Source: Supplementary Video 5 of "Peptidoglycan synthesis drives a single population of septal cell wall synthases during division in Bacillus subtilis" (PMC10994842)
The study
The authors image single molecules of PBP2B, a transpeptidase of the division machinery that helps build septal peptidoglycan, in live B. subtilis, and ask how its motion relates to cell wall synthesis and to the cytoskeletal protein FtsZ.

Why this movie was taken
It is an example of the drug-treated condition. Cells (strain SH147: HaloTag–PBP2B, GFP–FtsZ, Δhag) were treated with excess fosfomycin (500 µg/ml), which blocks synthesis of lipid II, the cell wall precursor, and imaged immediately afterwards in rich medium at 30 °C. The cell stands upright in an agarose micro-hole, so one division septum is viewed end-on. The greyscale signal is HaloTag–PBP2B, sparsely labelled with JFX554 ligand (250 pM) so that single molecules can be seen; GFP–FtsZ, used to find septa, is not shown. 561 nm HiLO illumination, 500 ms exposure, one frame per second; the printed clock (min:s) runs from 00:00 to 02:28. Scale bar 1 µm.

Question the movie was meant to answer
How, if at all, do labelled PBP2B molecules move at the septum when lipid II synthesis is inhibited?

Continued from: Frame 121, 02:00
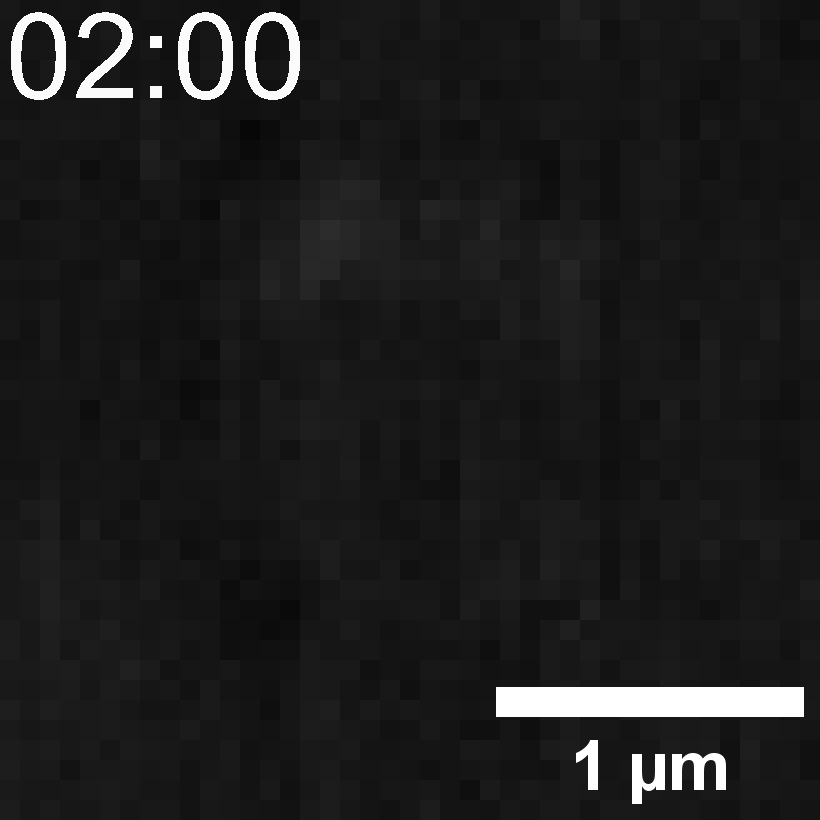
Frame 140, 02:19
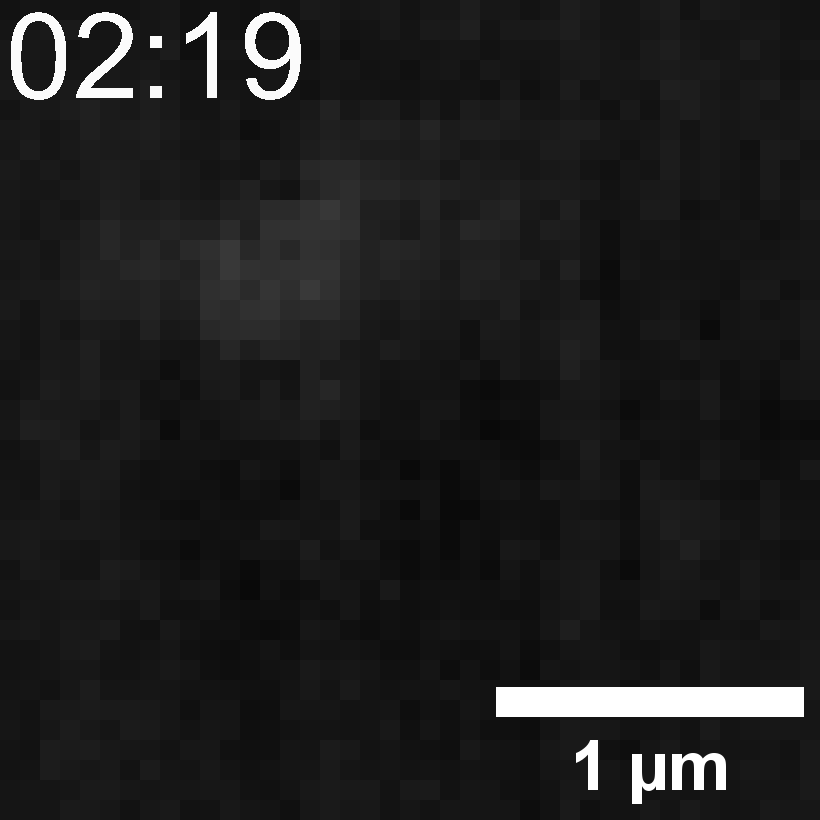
Labelled PBP2B has probably come into view without being held at the septum. After at least 13 seconds with nothing beyond the very faint outline of the cell, a small patch appears at 02:17 and grows abruptly at 02:18–02:19 into the clearest signal since the last bound population went dark. It is then about 0.6 µm across or more, with a brighter core and faint wings, roughly twice the width of the compact spots of arrested PBP2B, and its core sits at or just outside one edge of the faint outline.

A molecule diffusing fast enough to blur this much within one exposure, probably a few tenths of a square micrometre per second, should cross most of the cell between frames, yet the patch centre shifts only about 0.1 µm in two seconds. Free diffusion in the septal plane therefore fits poorly. PBP2B in the side wall membrane, above or below the focal plane, fits better, as could confined motion there or stray dye.

The patch lies about 0.2–0.3 µm from the faint signal at 02:00, but the gap in time rules out calling them one molecule or inferring travel. If this is PBP2B, an unbound pool coexists with the stalled one, so fosfomycin need not have trapped every molecule. A later compact, stationary spot would indicate capture.

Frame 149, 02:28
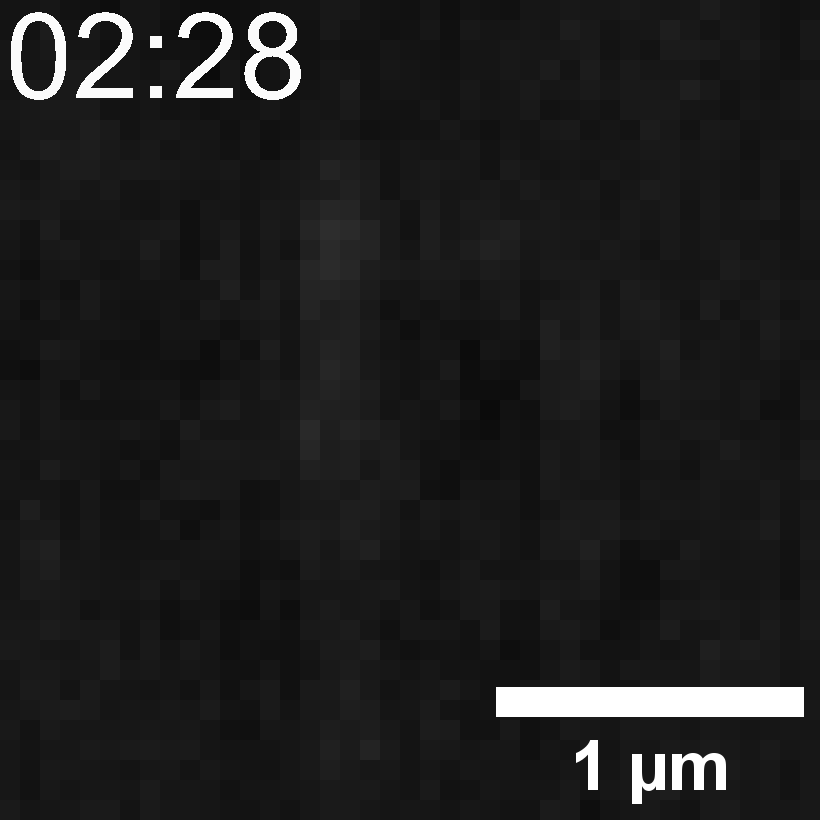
The PBP2B that probably came into view is not captured at the septum. The broad patch at 02:19 has mostly gone by 02:20, leaving a smaller, dimmer remnant about 0.35 µm away at the edge of the faint cell outline, and no compact spot forms afterwards. Such a brief appearance fits a molecule moving out of focus or bleaching, although stray dye remains possible. A faint, straight band persists to 02:28 on the same side. It follows the side of the outline that has been present since the bound spots vanished, and it coincides with column noise from the camera that continues beyond the cell. I would not read it as PBP2B moving along the septum.

Over the whole movie, every PBP2B population that was clearly bound disappeared close to where it started, one after about 100 seconds, and none travelled around the ring. That fits septal synthases needing lipid II to move and argues against FtsZ treadmilling carrying these molecules. In *E. coli*, fosfomycin likewise almost abolished directional movement of FtsN, which travels with the septal synthases (PMC9525312). Attributing the arrest to fosfomycin here still needs untreated cells and many tracks, plus evidence that FtsZ kept treadmilling.

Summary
In a dividing *B. subtilis* cell, FtsW polymerises lipid II into glycan strands and PBP2B crosslinks them, while treadmilling FtsZ organises the machinery from inside the membrane. Fosfomycin cuts off lipid II supply, so motion powered by synthesis should stop, while motion powered by FtsZ should continue.

At 00:00, PBP2B occupied three places on the septum: two compact spots and a dimmer patch. All stayed put. The patch faded in place, mostly by 00:09 and almost completely by about 00:12. The lower population lost over half its signal by 00:25, nearly vanished at 00:26–00:31, brightened gradually at almost the same place by 00:34–00:35, then was lost. The upper population stayed within about 65 nm until it went dark at 01:39–01:41, probably by bleaching. No compact spot followed. A broad patch at 02:17–02:19 may have been PBP2B outside the focal plane or moving in the membrane, but it was not captured. No labelled molecule visibly travelled around the septum.

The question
The clearly bound PBP2B molecules did not move measurably around the septum. The movie answers this clearly for this cell. From 00:00 to 00:19, two populations kept their positions, and their separation of about 0.58 µm, which argues against drift hiding motion. The upper one was still in place at 00:56 and until about 01:40, limiting steady motion to roughly 0.7 nm/s, against about 28 nm/s for FtsZ treadmilling in other work (PMC8079713).

The movie only partly answers why. Arrest fits PBP2B needing lipid II to move. In an untreated septum from the same study (Supplementary Video 1), one labelled PBP2B moved about 0.4 µm in 30 s, at roughly 16 nm/s, so such motion is easy to see when it occurs. Its neighbour there hardly moved for about 30 s, so a still molecule alone does not prove drug arrest. Other bacteria point the same way: fosfomycin almost abolished directional movement of the synthase partner FtsN in *E. coli* (PMC9525312), and blocking lipid II flipping slowed the septal synthases of *S. aureus* about threefold without slowing FtsZ (PMC10994846). FtsZ is not shown here, stuck or inactive protein would look equally still, and after 01:41 there is little to measure.

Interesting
1. PBP2B was already still at 00:00, with no visible slowing phase. The usable lipid II pool may empty very quickly. I am moderately sure of the stillness but unsure of the cause, because the delay after treatment is unknown. Adding fosfomycin by microfluidics during imaging would time the stop; washout would test whether it reverses.

2. One population stayed bound for about 100 s, probably longer than an FtsZ subunit stays in a filament (an *E. coli* FtsZ ring recovers from bleaching with a half-time of about 16 s, PMC9525312). The synthase may be anchored to the wall or an unfinished strand. The dwell is well supported, the anchor a guess. Tracking PBP2B with bleaching controls, with FtsZ treadmilling blocked or FtsW catalytically inactive, would test it.

3. The lower site darkened and recovered at 00:26–00:35. The recovery took about four seconds, too gradual for one dye blinking, so a shift through focus, or unbinding and recapture, is more likely; I am unsure which. Capture does seem possible under this drug: in the study's other fosfomycin movie (Supplementary Video 6), new compact, stationary spots appear at places on the septum that were dark before. Imaging several focal planes at once, with fixed cells to measure blinking and two HaloTag dyes to mark exchange, would separate these.

